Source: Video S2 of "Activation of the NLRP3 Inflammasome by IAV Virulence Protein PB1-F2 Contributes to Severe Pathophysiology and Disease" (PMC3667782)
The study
The authors expose mice, mouse macrophages and human blood cells to influenza virus with or without PB1-F2, or to a peptide from the C-terminal end of PB1-F2, and test for inflammation and the role of the inflammasome, a cytoplasmic protein complex that includes NLRP3, ASC and caspase-1.

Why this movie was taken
It is the wide-field, many-cell view in the live imaging of peptide-treated cells. The cells are immortalized NLRP3-deficient mouse macrophages, stably given back NLRP3 together with cerulean-tagged ASC (blue, shows where ASC is). They are treated with PB1-F2 peptide from the PR8 virus strain labelled with pHrodo (red), a dye that fluoresces much more strongly in acidic surroundings. Single panel with grey borders; maximum intensity projection of 6 confocal planes. The caption states one stack every 6 min for 3.5 h; the printed clock runs only 0 to 44 s over 45 frames, so it probably counts frames. Scale bar 50 µm.

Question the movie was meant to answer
Across many cells, do the red peptide signal and the distribution of blue ASC change after peptide is added, and if so where, when and in how many cells?

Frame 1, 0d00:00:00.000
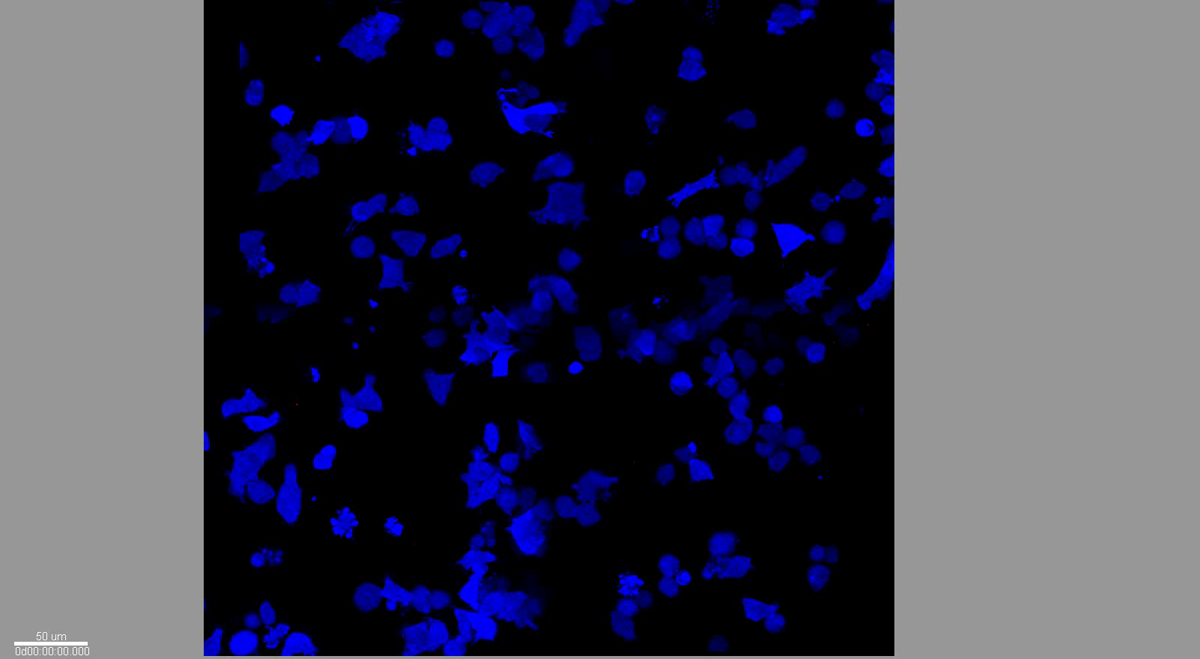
These macrophages are at rest, with the parts of an NLRP3 inflammasome in place but apparently unassembled in most cells. NLRP3 is a cytosolic sensor of cell damage. Work in other macrophages shows that, once triggered, it nucleates ASC, which polymerizes within minutes and drains from the whole cell into a single speck, about a micrometre wide in cells carrying ASC-GFP [PMC13139490]; abundant tagged ASC and a saturated display could make it look larger. The speck activates caspase-1, which matures IL-1β and can kill the cell by pyroptosis. Here ASC-cerulean still spreads through the cell bodies, rounded or spread and angular. Brightness varies widely between neighbours, probably reflecting unequal ASC expression and cell thickness, so some cells may be more prone to assembly than others.

A few cells are already knobbly clusters of blebs, and a few compact ASC-bright bodies lie between cells. These are a background to subtract before blaming the peptide.

The pHrodo-labelled PB1-F2 peptide shows only one faint speck, outside any cell, so little or none has reached an acidic compartment; peptide at neutral pH would be nearly dark. The experiment asks whether macrophages take peptide into acidifying phagosomes or endolysosomes, and whether ASC then condenses. Lysosomal damage is one plausible link between the two, but these markers do not report it directly.

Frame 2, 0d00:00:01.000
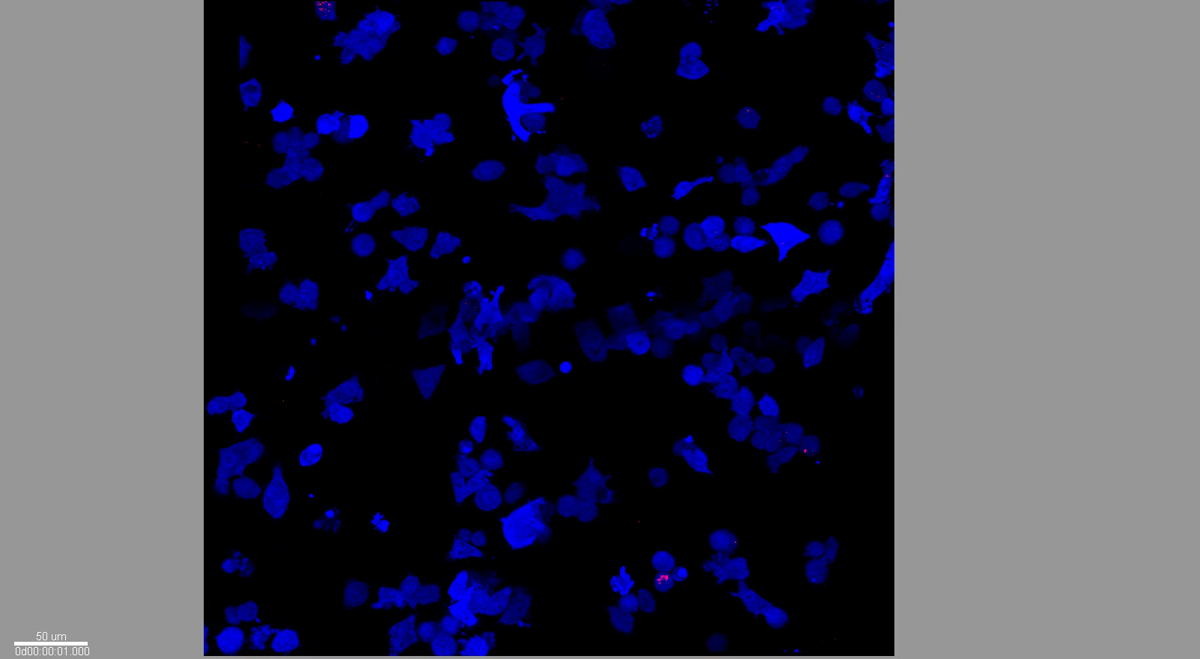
A few macrophages have probably begun moving PB1-F2 peptide into acidic compartments. The first clear pHrodo signal is a tight cluster of puncta among small rounded cells near the lower edge, with a weaker cluster in a cell at the upper edge and single dots at a few others. Grains rather than a diffuse haze fit peptide packaged in endosomes or phagosomes, though peptide stuck to a dying cell could look similar. If each clock unit is one stack of about 6 min, this speed is reasonable for endocytosis and acidification. Most cells remain negative, so uptake is uneven.

ASC stays diffuse in intact cells, including around the peptide-positive ones, so early uptake has not visibly triggered assembly. Many macrophages have changed shape, extending or retracting processes, as motile cells do. One cell that was already blebbed at the start loses most of its ASC in this single interval and leaves a compact ASC-bright body about 6 µm across beside a faint remnant. That could be a speck or a sealed fragment, and the cell was failing before any acidic peptide appeared, so the peptide is not clearly its cause.

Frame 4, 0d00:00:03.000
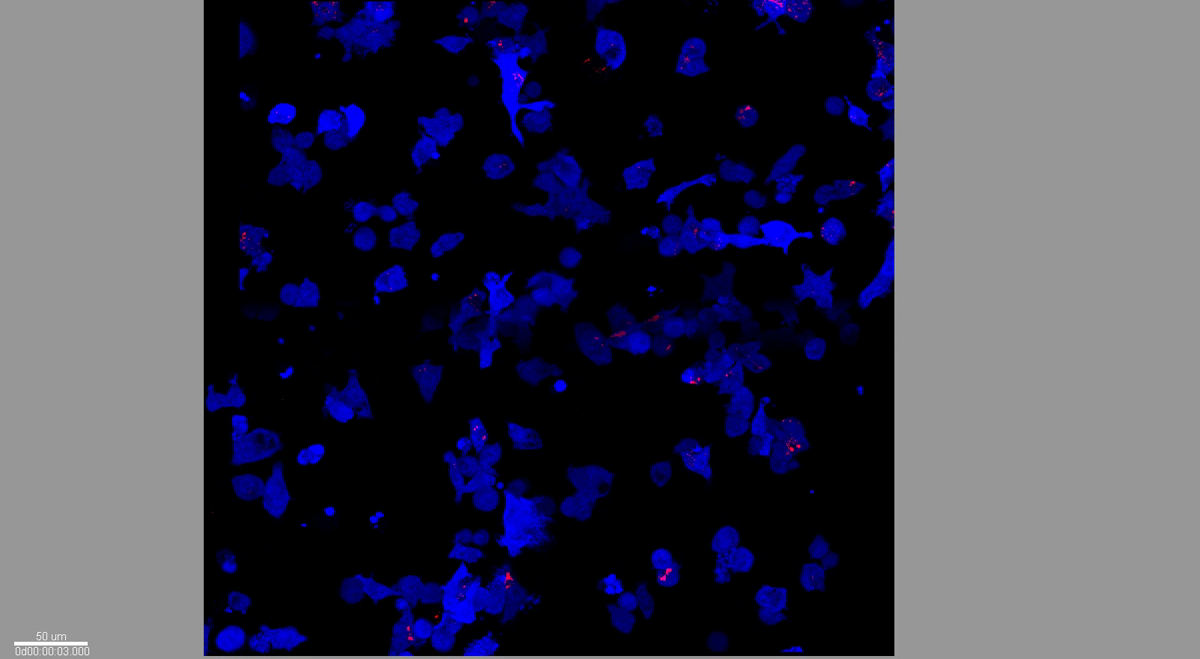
Macrophages across the field are now taking up PB1-F2 peptide and delivering it to acidic compartments. pHrodo puncta spread from a handful of cells to roughly a quarter of them, and their total area rises about sevenfold in two intervals (about 12 min if one clock unit is one stack). Because pHrodo brightens with acidity, this rise probably combines continuing uptake with acidification of vesicles already inside. Spread, shape-changing macrophages carry many of the puncta; the bright branched cell near the upper edge gains several while lengthening its processes. That weakens the idea that the signal is mainly peptide stuck to dying cells.

The first intact macrophage now behaves as inflammasome assembly predicts. A cell in the upper left corner, diffusely filled with ASC one stack earlier, drops to a round ghost holding a compact, two-part ASC-bright body about 5 µm long. Condensation of ASC into specks followed by leakage of the remainder is the likeliest reading, although a sealed fragment is not excluded. It carried almost no visible peptide, whereas the most loaded cells keep diffuse ASC. A large acidic load is therefore neither needed nor immediately sufficient for this response.

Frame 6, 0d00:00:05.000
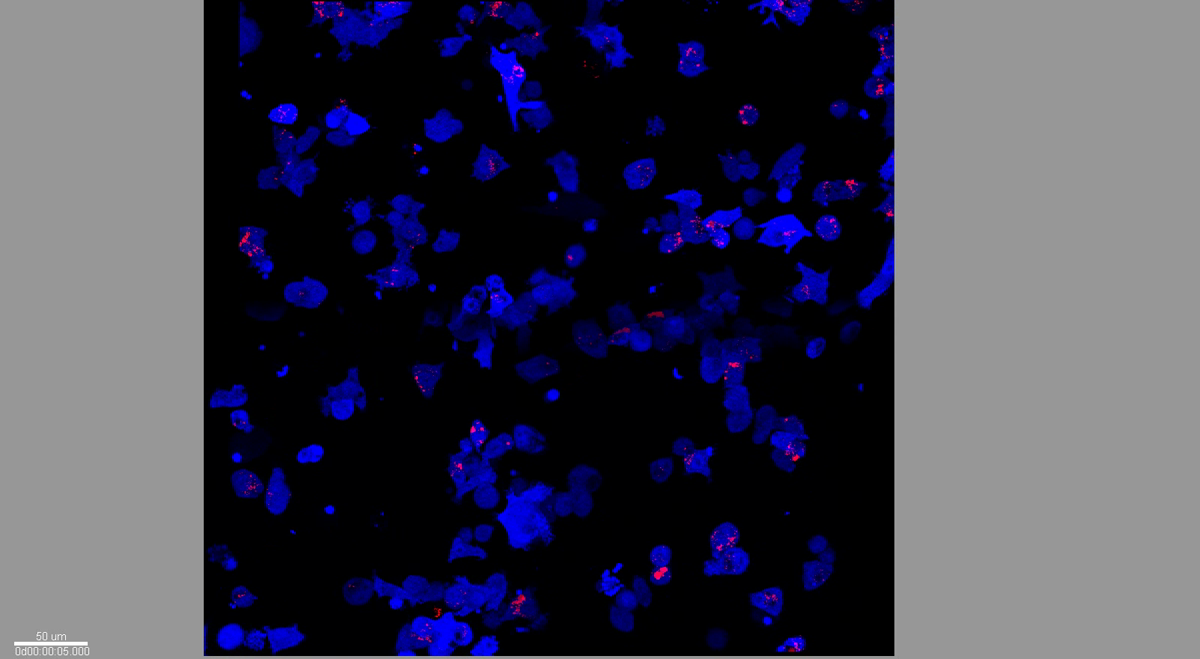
ASC collapse now spreads to several macrophages while peptide uptake becomes common. Within one stack each, a spread cell at the left edge, an angular one near the right edge and one at upper left swap diffuse ASC for one or two compact bodies; one stack later the large sprawling macrophage above centre does the same. Two leave clear, outline-shaped ghosts. A bright point appearing just as the cytoplasm empties is what ASC speck assembly followed by loss of membrane integrity would produce. The bodies are about 5 to 7 µm wide, large for specks, but abundant tagged ASC and saturation would enlarge them; sealed fragments remain an alternative for individual cells. In other macrophages such specks are released by pyroptosis [PMC9174887].

pHrodo now marks a little under half of the cells, and scattered dots have become brighter, clustered puncta, as in the row of rounded and spread cells right of centre. This fits continuing endocytosis plus acidification, perhaps with vesicles gathering near the nucleus. The collapsing cells carried few or no visible puncta beforehand, and most loaded macrophages keep diffuse ASC, so heavy acidic loading does not predict these first collapses.

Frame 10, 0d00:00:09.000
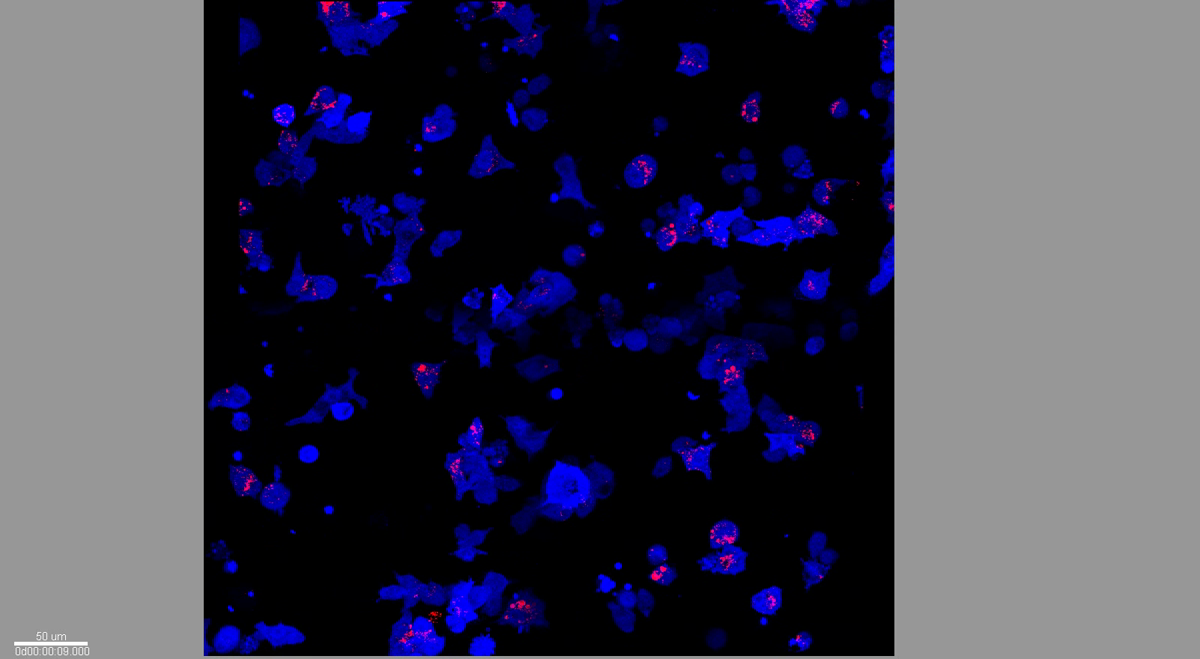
ASC collapse now reaches peptide-loaded macrophages. The bright branched macrophage near the upper edge, which carried many puncta, contracts and then loses its diffuse ASC and all its pHrodo signal within one stack, leaving a round body about 4 µm wide and a longer rod-shaped remnant. A smaller loaded cell beside it fades to a ghost still dotted with puncta, next to a compact body. A spread cell to their right with few puncta, and a rounded cell at lower left with a modest load, each drop from full ASC to a faint trace around a body of 3 to 4 µm in one stack. Speck assembly followed by lysis explains this pattern best; the rod may be a cell fragment.

Elsewhere macrophages keep concentrating PB1-F2 peptide. About half are positive, little more than before, so the rise is mainly in load per cell, with puncta clustering in cells such as the stacked group right of centre.

Most heavily loaded cells still hold diffuse ASC. Another cell left of centre throws out arms and blebs that all contain ASC. The large bright macrophage below centre crawls onto dim neighbours and rounds up around a darker centre, which looks like shape change rather than assembly.

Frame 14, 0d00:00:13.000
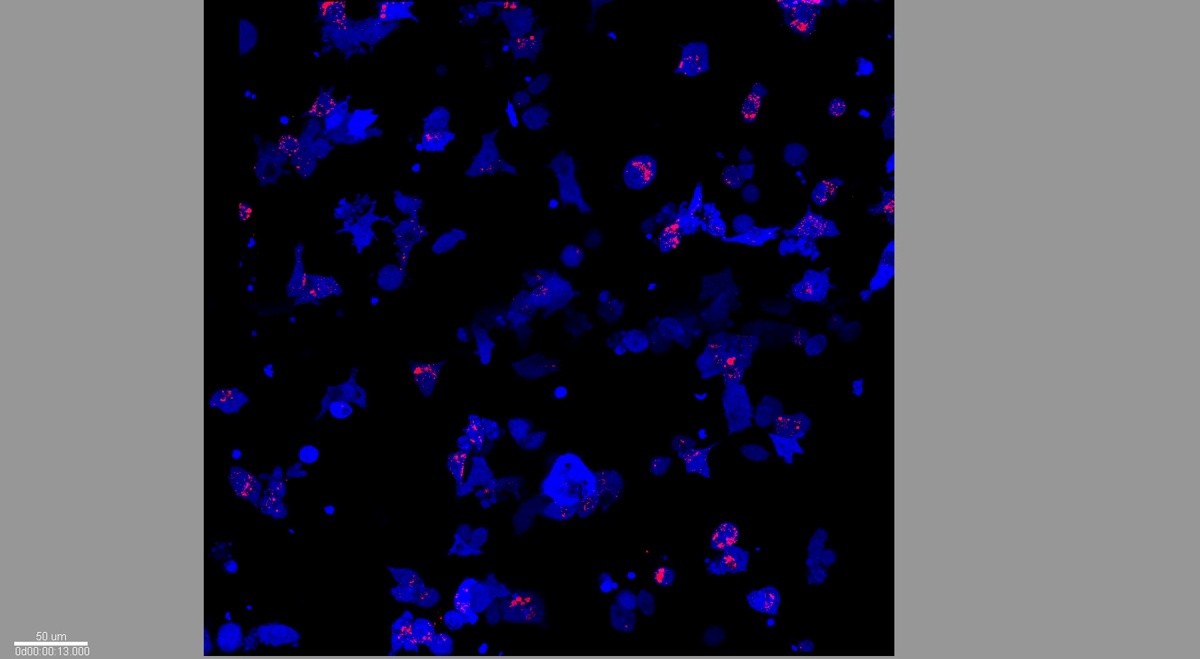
Heavily peptide-loaded macrophages now collapse around compact ASC bodies, the clearest link so far between acidic peptide and ASC condensation. At upper left, a rounded cell packed with puncta shrinks its ASC to a central mass ringed by pHrodo in one stack; in the next, only a body about 5.5 µm wide remains and the puncta are nearly gone. A loaded cell at the left edge repeats this: diffuse ASC drains to a central body within one stack while puncta briefly persist in its ghost. ASC therefore goes before vesicle acidity is lost, as expected if the cell assembles a speck and then lyses. Loaded cells still differ in fate, so load alone is not decisive.

A second form of damage appears. A loaded cell left of the large bright macrophage blebs within one stack and keeps its puncta, and the bright chain in the upper right narrows and fragments into lobes. ASC fills these lobes instead of draining to a point, resembling apoptosis more than speck-led pyroptosis.

Total pHrodo signal has stopped rising. In the stacked group right of centre, puncta gather into one larger focus, by clustering or fusion of vesicles. The large bright macrophage shows shifting dark holes, probably vacuoles, while dim neighbours beneath it gain puncta.

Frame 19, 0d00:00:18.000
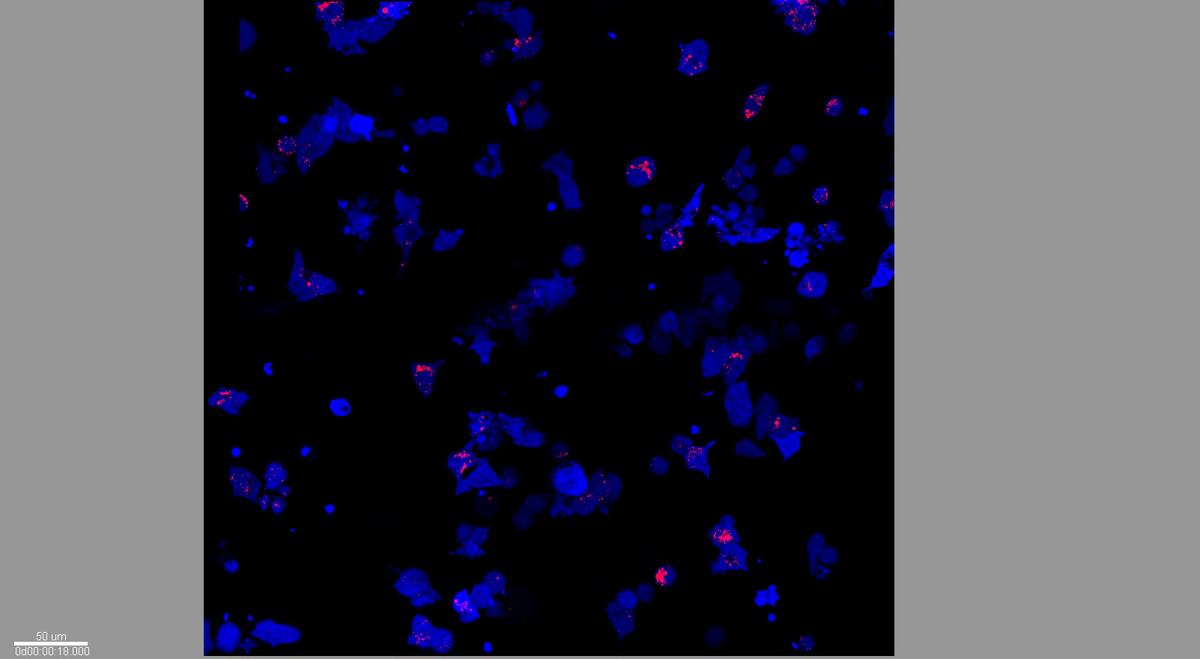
Cell loss now outpaces peptide loading, by both routes. In the draining route, a smooth ASC-filled ball at left condenses within about two stacks to a body about 6 µm wide. A thin, dim spread cell above the vacuolated macrophage develops a bright body at its end, then fades to nothing around it over about two stacks. A loaded, lobed cell to the left of that macrophage becomes a ghost beside a compact body of about 4 µm while its puncta disappear. These fit ASC condensation and lysis. In the other route, a peptide-loaded cell in the upper right rounds into bright, ASC-filled beads, and the large vacuolated macrophage shrinks within one stack to a smooth ball and loses its dark spaces. A rounded cell left of centre empties in one stack without any body, so lysis does not always leave a visible speck.

pHrodo area has fallen by about 40% over this interval. Bleaching is unlikely to explain most of it, because the rounded, loaded macrophage above centre dims much less; loss of loaded cells and of vesicle acidity both contribute. The focus right of centre has separated into smaller puncta, so vesicle clustering is likelier than fusion. Many loaded cells survive with diffuse ASC.

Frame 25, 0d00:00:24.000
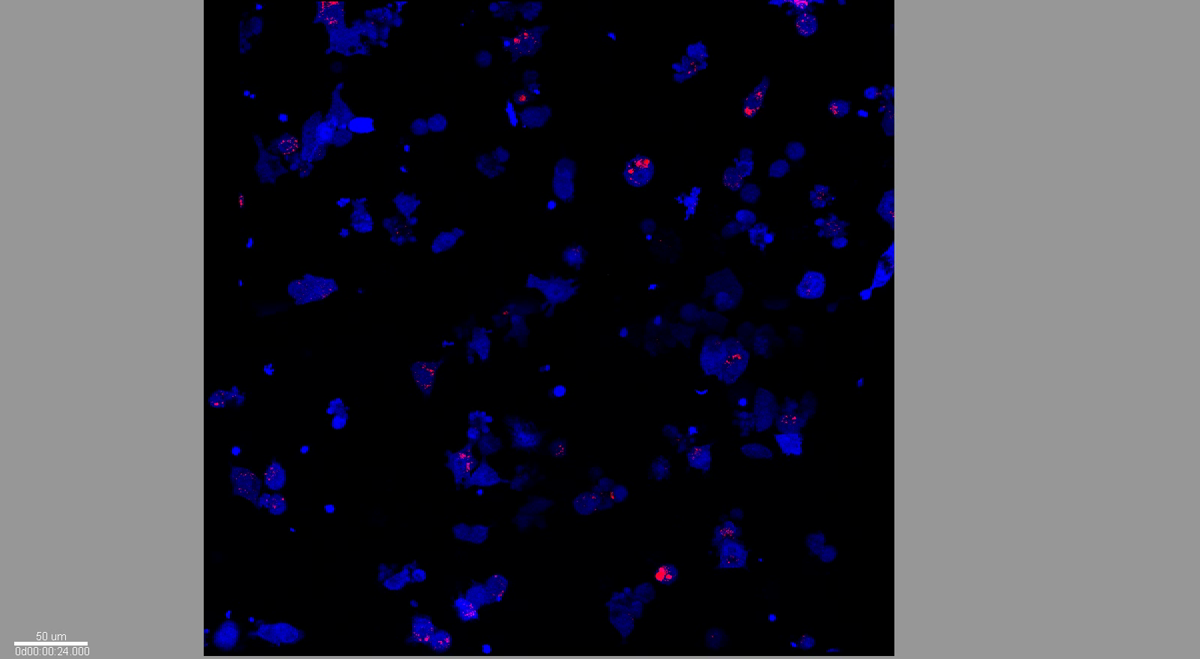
ASC condensation continues even in macrophages with almost no visible peptide. Two dim rounded cells right of centre each turn, within one stack, into a body about 4 µm wide beside a faint ghost. A nearby oval cell condenses into a slightly larger body with fading lobes over about three stacks. All three fit speck assembly and lysis, and none carried clear puncta, so peptide load below detection or damage from neighbours remains possible. In other work extracellular specks can seed inflammasomes in cells that engulf them [PMC9174887]; nothing here shows that.

Other macrophages end without a speck. The ASC-filled ball below centre disappears within one stack, leaving only a dim patch. Its peptide-bearing neighbours stay visible, so a general focus drift is unlikely, although membrane rupture and detachment both still fit. In the upper right, a peptide-loaded cell rounds and blebs with its pHrodo puncta intact, then loses nearly all ASC and pHrodo signal together in one stack. Lysis that ended vesicle acidity, or departure of the whole cell, would do this; slow bleaching would not.

The loaded cell above the oval one survives, its puncta regrouping amid diffuse ASC. Overall pHrodo signal keeps declining, with a few bright foci persisting.

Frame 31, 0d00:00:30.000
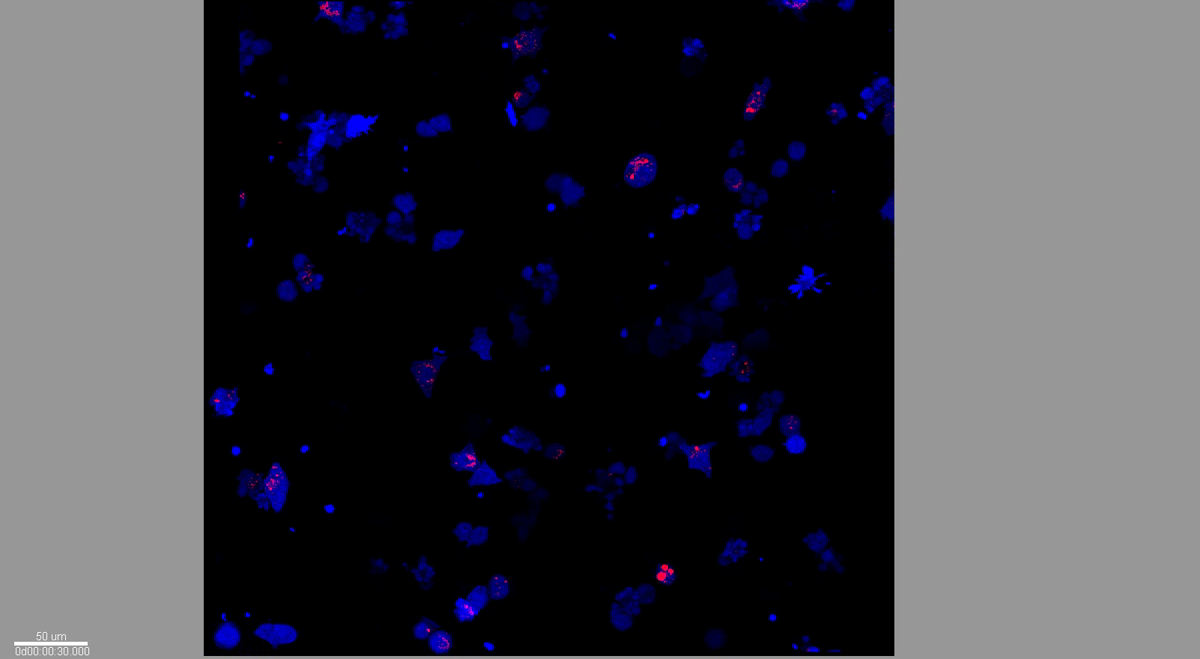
Macrophages keep dying by two visible routes. In the draining route, a dim, spread cell at upper left gains a central bright point while its ASC still outlines the cell; one stack later the outline is gone and a body about 3 µm wide remains. The point appears before the cell empties, the order expected if ASC assembles first and the membrane fails next. Its loaded neighbour breaks up at the same time, leaving scattered puncta that fade over two to three stacks without a body.

In the lobing route, the bright oval cell toward the right edge, with few puncta, abruptly throws out radial, ASC-filled arms between two neighbouring stacks. The arms persist for several stacks as the body contracts, resembling the membrane protrusions of apoptotic cells rather than the swelling typical of pyroptosis.

Other loaded cells vary. One in the upper right blebs, then loses ASC and puncta within about two stacks. A spread cell at left breaks into lobes but keeps its acidic puncta. The pair below centre right becomes a dim, lobed cluster with few puncta left. Several loaded cells survive with diffuse ASC, and many of the compact ASC bodies left by earlier collapses stay fixed among empty areas.

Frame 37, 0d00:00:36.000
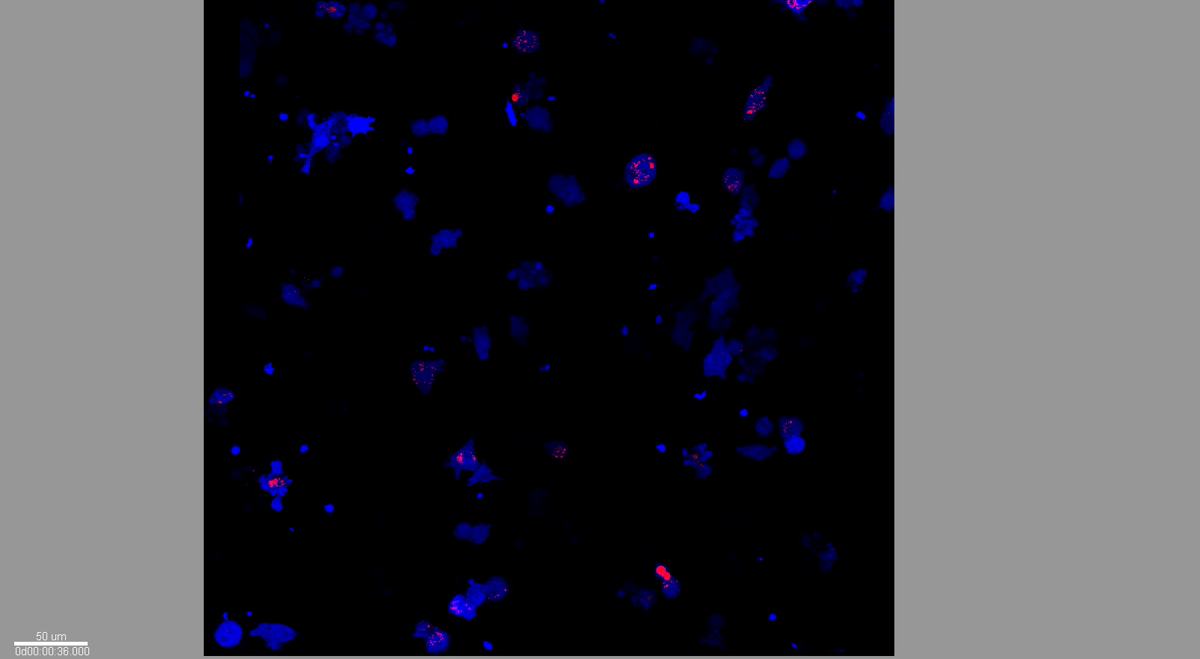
Macrophages now die mainly by lobing, and no new cell is seen draining to a compact ASC body in this interval. Two well-loaded cells enter this route. A spread cell at lower left contracts and breaks into ASC-filled lobes around centrally gathered pHrodo puncta. Another, below and right of centre, stays spread for about three stacks, then retracts, blebs and dims, keeping some acidic peptide. ASC is partitioned into their lobes, again resembling apoptotic breakdown. In other work PR8 PB1-F2 peptide also kills through BAK/BAX and mitochondria, and kills macrophages by necrosis [PMC2908617], so a death separate from speck assembly is plausible here.

The final loss is abrupt. The radial-armed cell is gone within one stack, through lysis or detachment, and an already lobed cell with puncta disperses over about two.

A compact, round ASC body near the centre, roughly 8 µm across, holds still and then disappears in one stack. It was present before any peptide signal, so it is probably a shrunken cell or sealed fragment; most smaller bodies left by collapsed cells outlast it.

Not every loaded cell dies. The rounded macrophage above centre keeps diffuse ASC while its puncta regroup into several larger foci, and a nearly ASC-dark cell retains its puncta.

